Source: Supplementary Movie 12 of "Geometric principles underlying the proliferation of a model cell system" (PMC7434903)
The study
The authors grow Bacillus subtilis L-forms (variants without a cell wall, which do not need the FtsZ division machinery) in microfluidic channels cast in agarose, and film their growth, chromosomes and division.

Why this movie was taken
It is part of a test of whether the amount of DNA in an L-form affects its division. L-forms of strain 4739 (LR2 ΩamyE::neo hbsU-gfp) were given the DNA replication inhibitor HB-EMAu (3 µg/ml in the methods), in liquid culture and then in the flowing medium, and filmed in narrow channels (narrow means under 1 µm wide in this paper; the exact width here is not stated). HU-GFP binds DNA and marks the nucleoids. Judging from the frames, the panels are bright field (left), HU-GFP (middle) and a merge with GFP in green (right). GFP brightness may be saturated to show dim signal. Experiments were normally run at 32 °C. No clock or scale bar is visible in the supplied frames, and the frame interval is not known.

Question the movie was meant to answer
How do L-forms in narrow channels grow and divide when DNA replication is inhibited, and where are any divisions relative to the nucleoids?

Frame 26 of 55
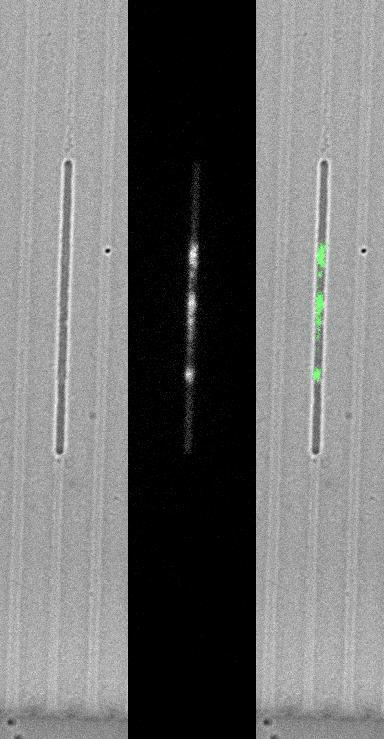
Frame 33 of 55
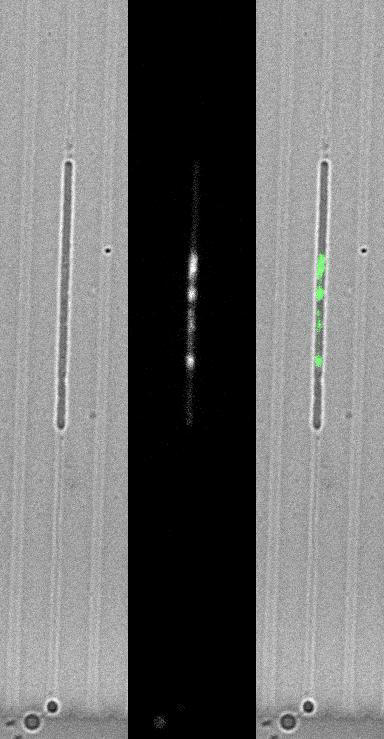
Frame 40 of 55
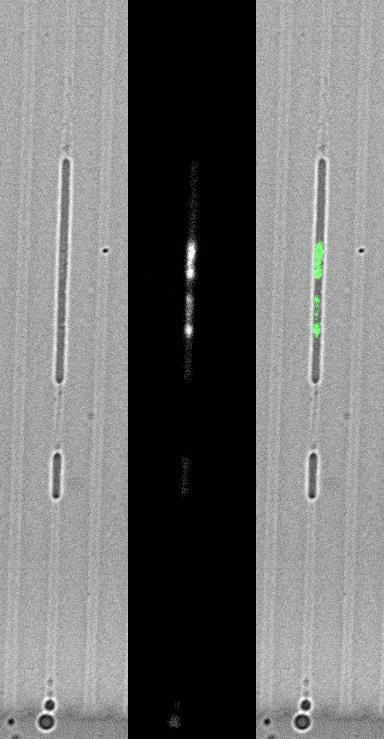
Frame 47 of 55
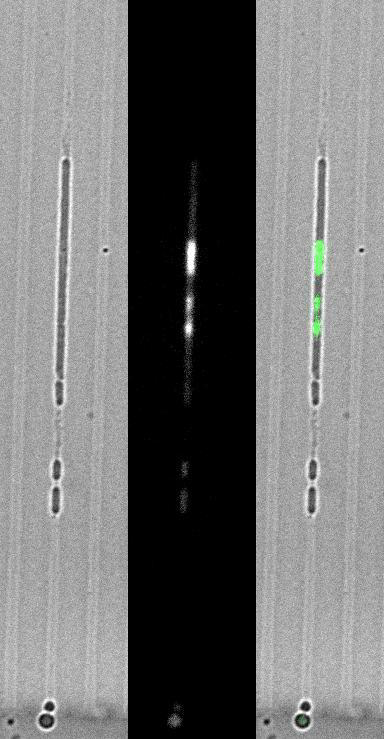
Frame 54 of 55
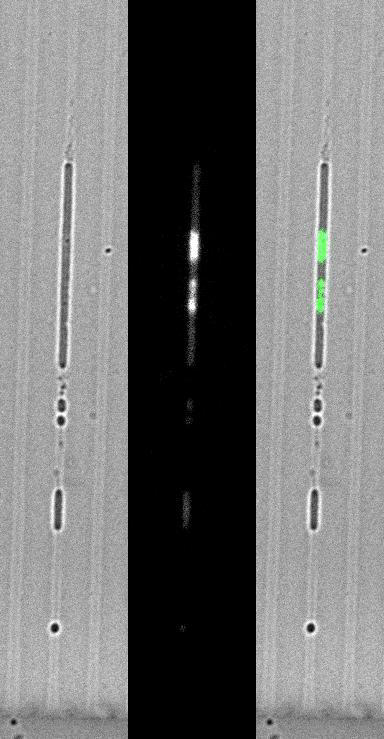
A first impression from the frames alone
The DNA recentres after lopsided divisions, even when the cell is hardly growing. Frames: just before the second cut the HU-GFP stretch sits close to mid-cell. Cuts 2 and 3 remove only the front, leaving the DNA's midpoint roughly 15% of cell length forward of the new mid-cell (frames 27 and 36). By frame 33 front regrowth and DNA retreat reduce the offset. From frame 36 to 55 the cell gains little net length, yet the offset falls to a few percent. The rear edge of the DNA also moves rearward while the rear tip stays nearly fixed, so this is translation as well as contraction of the front. Established: nucleoids can be centred by crowding and polysome exclusion in walled bacteria. Inference: a similar force balance may act in a wall-less cell without ongoing replication, and the asymmetric cut serves as a natural perturbation of it. This is distinct from elastic recoil, which need not move the rear edge backward.

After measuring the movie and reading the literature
DNA slides back to centre after lopsided divisions
When a wall-less bacterium held in a narrow channel loses a DNA-free piece from one end, its DNA ends up back near the middle of what remains, partly by regrowth and partly by moving; the movie's own paper already reports and plots this.

What pushes the DNA is untested: these movies have no ribosome marker, drug or cytoplasmic tracer. The movement itself is real, and the source paper already reports it.

I followed both cell ends and both DNA edges through all 55 frames. The cell loses a DNA-free piece from its front four times, and after 4 of 4 losses the DNA's midpoint comes back towards mid-cell: 9.1% to 1.5% of cell length, 15.2% to 4.4%, 14.6% to 4.2%, and 10.8% to 2.4%. The first reader's numbers are right, but the recoveries differ in kind.

After cuts 1 and 2 the cell grew strongly and the rear DNA edge moved forward, so regrowth of the front did most of the work. After cut 3 the cell hardly changed length for four frames while the front DNA edge retreated 23 px and the rear edge 4 px: mainly contraction. The reader missed a fourth loss, a bead pinched off over frames 45-49. The DNA barely moved for the first three frames of it. Then, between frames 49 and 55, with cell length steady at 211 px and DNA span at 87 px, both DNA edges moved back 6 px. Cross-correlation of the whole DNA profile gives 7 px, and four thresholds agree. That is translation, seen after 1 of 4 losses.

Drift is about 1 px, and a dark bright-field inclusion within the DNA region moves back with it, so this is not a display effect.

In Movie 13, 1 of 1 trackable cut shows the same: the offset jumps from 4% to 22%, recovers to 7.5% in five frames, and the far DNA-to-pole distance shrinks from 81 to 62 px. Its two uncut neighbours show no such jump. Movie 11 is mixed and cannot be scored: DNA retreats in one cell, but keeps advancing in the other, and neither rear end is in view.

The paper gives this a section, Fig. 6, Supplementary Fig. 5 and Movie 13. It reports movement faster than elongation, plots both pole distances, and doubts that entropic models account for the speed. This movie appears in Fig. 5e for another purpose. What is left is small: the paper's clear cases have a single nucleoid, and here one chain of lobes does it after successive losses.

A balance of pressures from material excluded from the DNA is the likeliest cause, by analogy with polysome work in E. coli. Flow of the whole cytoplasm is not excluded, because the only visible tracer sits inside the DNA.

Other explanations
1. Front regrowth alone. For: suffices for cuts 1 and 2 (2 of 4), where the rear edge moved forward. Against: cannot explain frames 36-40 or 49-55, without net growth. Sole cause under 5%; contributor certain.
2. Contraction or recoil of the DNA front. For: span 117 to 98 px in four frames after cut 3. Against: both edges move back equally in frames 49-55. Sole cause about 5%; contributor very likely.
3. Bulk cytoplasm or membrane flow carrying DNA backward. For: inclusion moves with DNA; debris builds up behind the rear tip. Against: rear tip is fixed. Not excluded, because the inclusion lies inside the DNA lobe and the rear/front free-GFP ratio was too noisy (0.65-1.13). About 25%.
4. Drift, threshold or saturation artefact. Against: speck, inclusion, cross-correlation and four thresholds. Under 3%.
5. Fixed tethering of DNA to the membrane. Against: DNA edges slide relative to both tips. About 5%.

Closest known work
Nearest: PMC7434903 (source; opened: text passages, Figs 5 and 6, Supplementary Fig. 5). Same strain, inhibitor, narrow channels and effect; differs in using single-nucleoid cells and one cut. What is left as new is only a several-lobed DNA chain and repeated losses in one cell.
PMC12187137 (opened at passages): in E. coli, nucleoid position and compaction follow polysome distribution, with some off-centre nucleoids in newborn cells; walled cells, no anucleate cut.
PMC6680996 (opened at passages): simulations asking whether generic DNA-crowder-membrane interactions centre a nucleoid; no division experiment.
Wu et al. 2019 (E. coli single nucleoids at mid-cell): known only through the source text; the search did not return it.
PMC12706056 (abstract only): asymmetric nucleoid positions and glycogen in E. coli.

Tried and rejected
Early trackers lost the cell's lower end in many frames because the channel axis was badly extrapolated; only a check, with a fixed channel slope, is used. The rear/front free-GFP ratio as a test of bulk flow was too noisy, the second fixed landmark was unusable, and the lower inclusion's automatic track was unreliable in frames 49-55. In Movie 13, frames 66 and 69 are tracker outliers. Movie 11 was tried as a replicate by kymograph and could not be scored, as the rear ends are out of view.

